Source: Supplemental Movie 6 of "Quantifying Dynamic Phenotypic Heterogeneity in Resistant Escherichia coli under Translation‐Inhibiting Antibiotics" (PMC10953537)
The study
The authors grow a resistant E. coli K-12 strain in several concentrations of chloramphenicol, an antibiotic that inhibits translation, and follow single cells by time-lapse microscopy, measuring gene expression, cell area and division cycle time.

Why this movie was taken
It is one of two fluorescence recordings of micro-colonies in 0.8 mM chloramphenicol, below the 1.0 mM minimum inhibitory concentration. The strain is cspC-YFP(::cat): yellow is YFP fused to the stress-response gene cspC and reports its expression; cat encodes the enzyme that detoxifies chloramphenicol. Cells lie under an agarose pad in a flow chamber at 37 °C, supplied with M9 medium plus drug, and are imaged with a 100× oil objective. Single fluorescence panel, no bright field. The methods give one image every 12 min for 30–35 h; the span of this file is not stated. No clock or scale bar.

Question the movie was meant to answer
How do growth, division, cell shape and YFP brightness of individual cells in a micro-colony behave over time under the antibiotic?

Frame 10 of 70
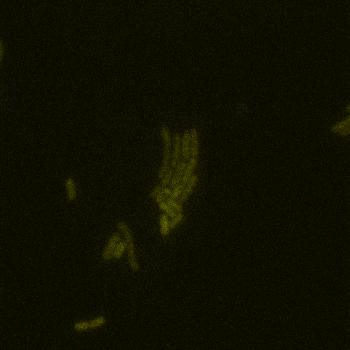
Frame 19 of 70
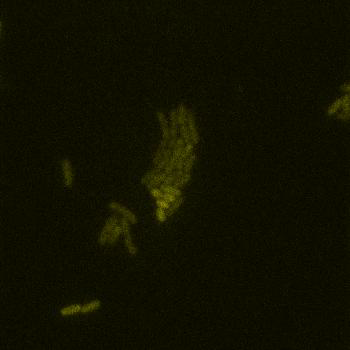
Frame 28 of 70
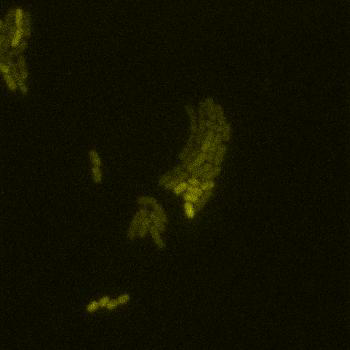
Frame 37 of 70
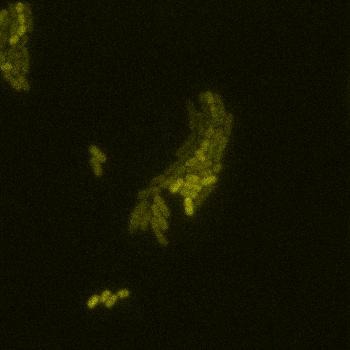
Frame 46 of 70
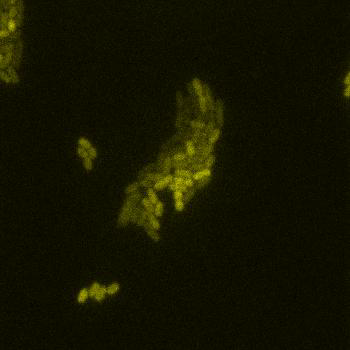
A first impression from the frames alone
Successive divisions outpace growth, so rods become stubby cells while the group keeps enlarging. Seen: one rod at frame 6 constricts around frames 26-30, packs into about four short cells by frames 46-49 and shows at least six short units by frames 67-68. The group outline keeps expanding, and each unit is much shorter than the founder. The isolated position makes this easier to read than in the packed colony. Known: reductive division is familiar in starvation, but here cells sit in supplied medium with a translation inhibitor and are still accumulating reporter. Inference: septation may be less restrained by the drug than elongation, or the division-size set point may fall steadily as cells adapt. The background does not predict progressive shrinkage under constant drug. Some units may be constrictions rather than completed divisions.

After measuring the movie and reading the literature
Two drugged bacterial lineages divide at smaller sizes
In constant chloramphenicol, two of two isolated lineages of resistant bacteria made their second division at about three quarters of the size of their first, but divisions then slowed and the cells enlarged again, so there is no steady shrinkage.

What cannot be tested comes first. There is no drug-free or growth-matched movie, no membrane dye and no division marker, so neither drug dependence nor mechanism can be tested, and I counted only two isolated lineages in this movie.

Within those limits, part of the observation holds. After registering the jumping field and thresholding relative to each group's own brightness, the upper rod elongated from 145 to 233 px before splitting, and its daughters split at about 176 px each. The lower isolated lineage gave 221 and then 172 px. So 2 of 2 lineages made the second division at 0.76-0.78 of the first division's size, after about 15 frames, whereas area doubled in 24-29 frames. Both groups kept enlarging. Cells slide past each other afterwards, so these divisions look real.

The stronger claim of continuing shrinkage does not hold. In the lower lineage 0 of 4 cells clearly divided over the next 33 or more frames, and they enlarged from 88 to 139 px. In the upper lineage the four cells grew from 94 to about 136 px; by frames 68-70 one had clearly divided, a second was deeply constricted, a third at most notched, and one was long and undivided. "At least six short units" therefore counts constrictions, as the first reader warned. The same trend in the packed colony is visible by eye only.

Elsewhere, one of three other fields agrees: at 0.9 mM a bright-field rod grows to about 65 px, shows three constrictions and breaks into short cells. The dormant cell divides once and stops. Movie 5, at the same dose, does not shrink early: a side lineage goes from about 158 to 195 and back to 155 px per cell.

My reading is delayed first division, catch-up division, then a pause with regrowth. That septation escapes the drug more than elongation remains possible but untested, and cells that pause division while elongating speak against it.

The source partly has this. Small cells are brighter and cycle faster, Table S3 makes large-dim to small-bright one-way at 0.8 mM, and Fig. 4 follows a bright cell undivided for 60 frames and another dividing three times before brightening. No figure viewed plots size by generation. The nearest paper opened, on YgjD depletion, has stepwise smaller divisions and no shrinkage in sensitive cells at the chloramphenicol MIC; another shows that the drug's effect on size depends on medium. What is left is a small lineage-level case of a known kind.

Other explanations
1. First reader: septation less restrained by the drug than elongation, or a steadily falling division size: about 20%. For: division size falls once in 2 of 2 lineages and possibly again in the 1-2 third-round cells of A that divide. Against: in B division stops while cells still elongate, the dormant cell does likewise after one division, and third-round cells enlarge. Untested with markers.
2. Slow-growth, pad-ageing or local nutrient effect unrelated to the drug: about 15%. For: B's growth halves and no control exists. Against: medium is pumped; A shrank at second division with unchanged growth (28 then 29 frames).
3. Optical artefact: about 5% for the first two rounds (cells slide apart; bright-field septa in another movie), but it does account for part of the reported third-round count in A, where notches were counted as cells.

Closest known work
PMC10953537 (source, opened): same strain and dose; one-way large-dim to small-bright switch in Table S3, no lineage sizes.
PMC3115834 (opened), nearest dynamics: YgjD depletion gives steadily smaller division size over consecutive divisions. It also reports NO size decrease for wild-type MG1655 on LB with chloramphenicol at MIC. Differs: sensitive strain, rich medium.
PMC7553314 (opened): pooled steady-state data; chloramphenicol raises or lowers cell size depending on medium. No transient, no CAT strain.
PMC6742476 and PMC11137094: search openings only.
What is left as new: two lineages with size at first and second division and the later pause, in a CAT-resistant strain.

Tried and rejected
My first draft counted 8 units in A's last round (70 px each) and a steady fall over three rounds; averaged frames show 5 to about 7, so that is withdrawn. I also withdrew the claim that Movie 5 shows the effect: measured early cells grow larger first, and a jump in area between f4 and f6 suggests a time gap in that file. A fixed threshold was dropped because brightening inflates area. LoG and watershed segmentation merged or split packed cells. Automatic lengths in Movie 1 merge cells and include a debris speck; only the lone founder's length is used. Searches for the earlier CAT growth-bistability paper returned nothing on target.

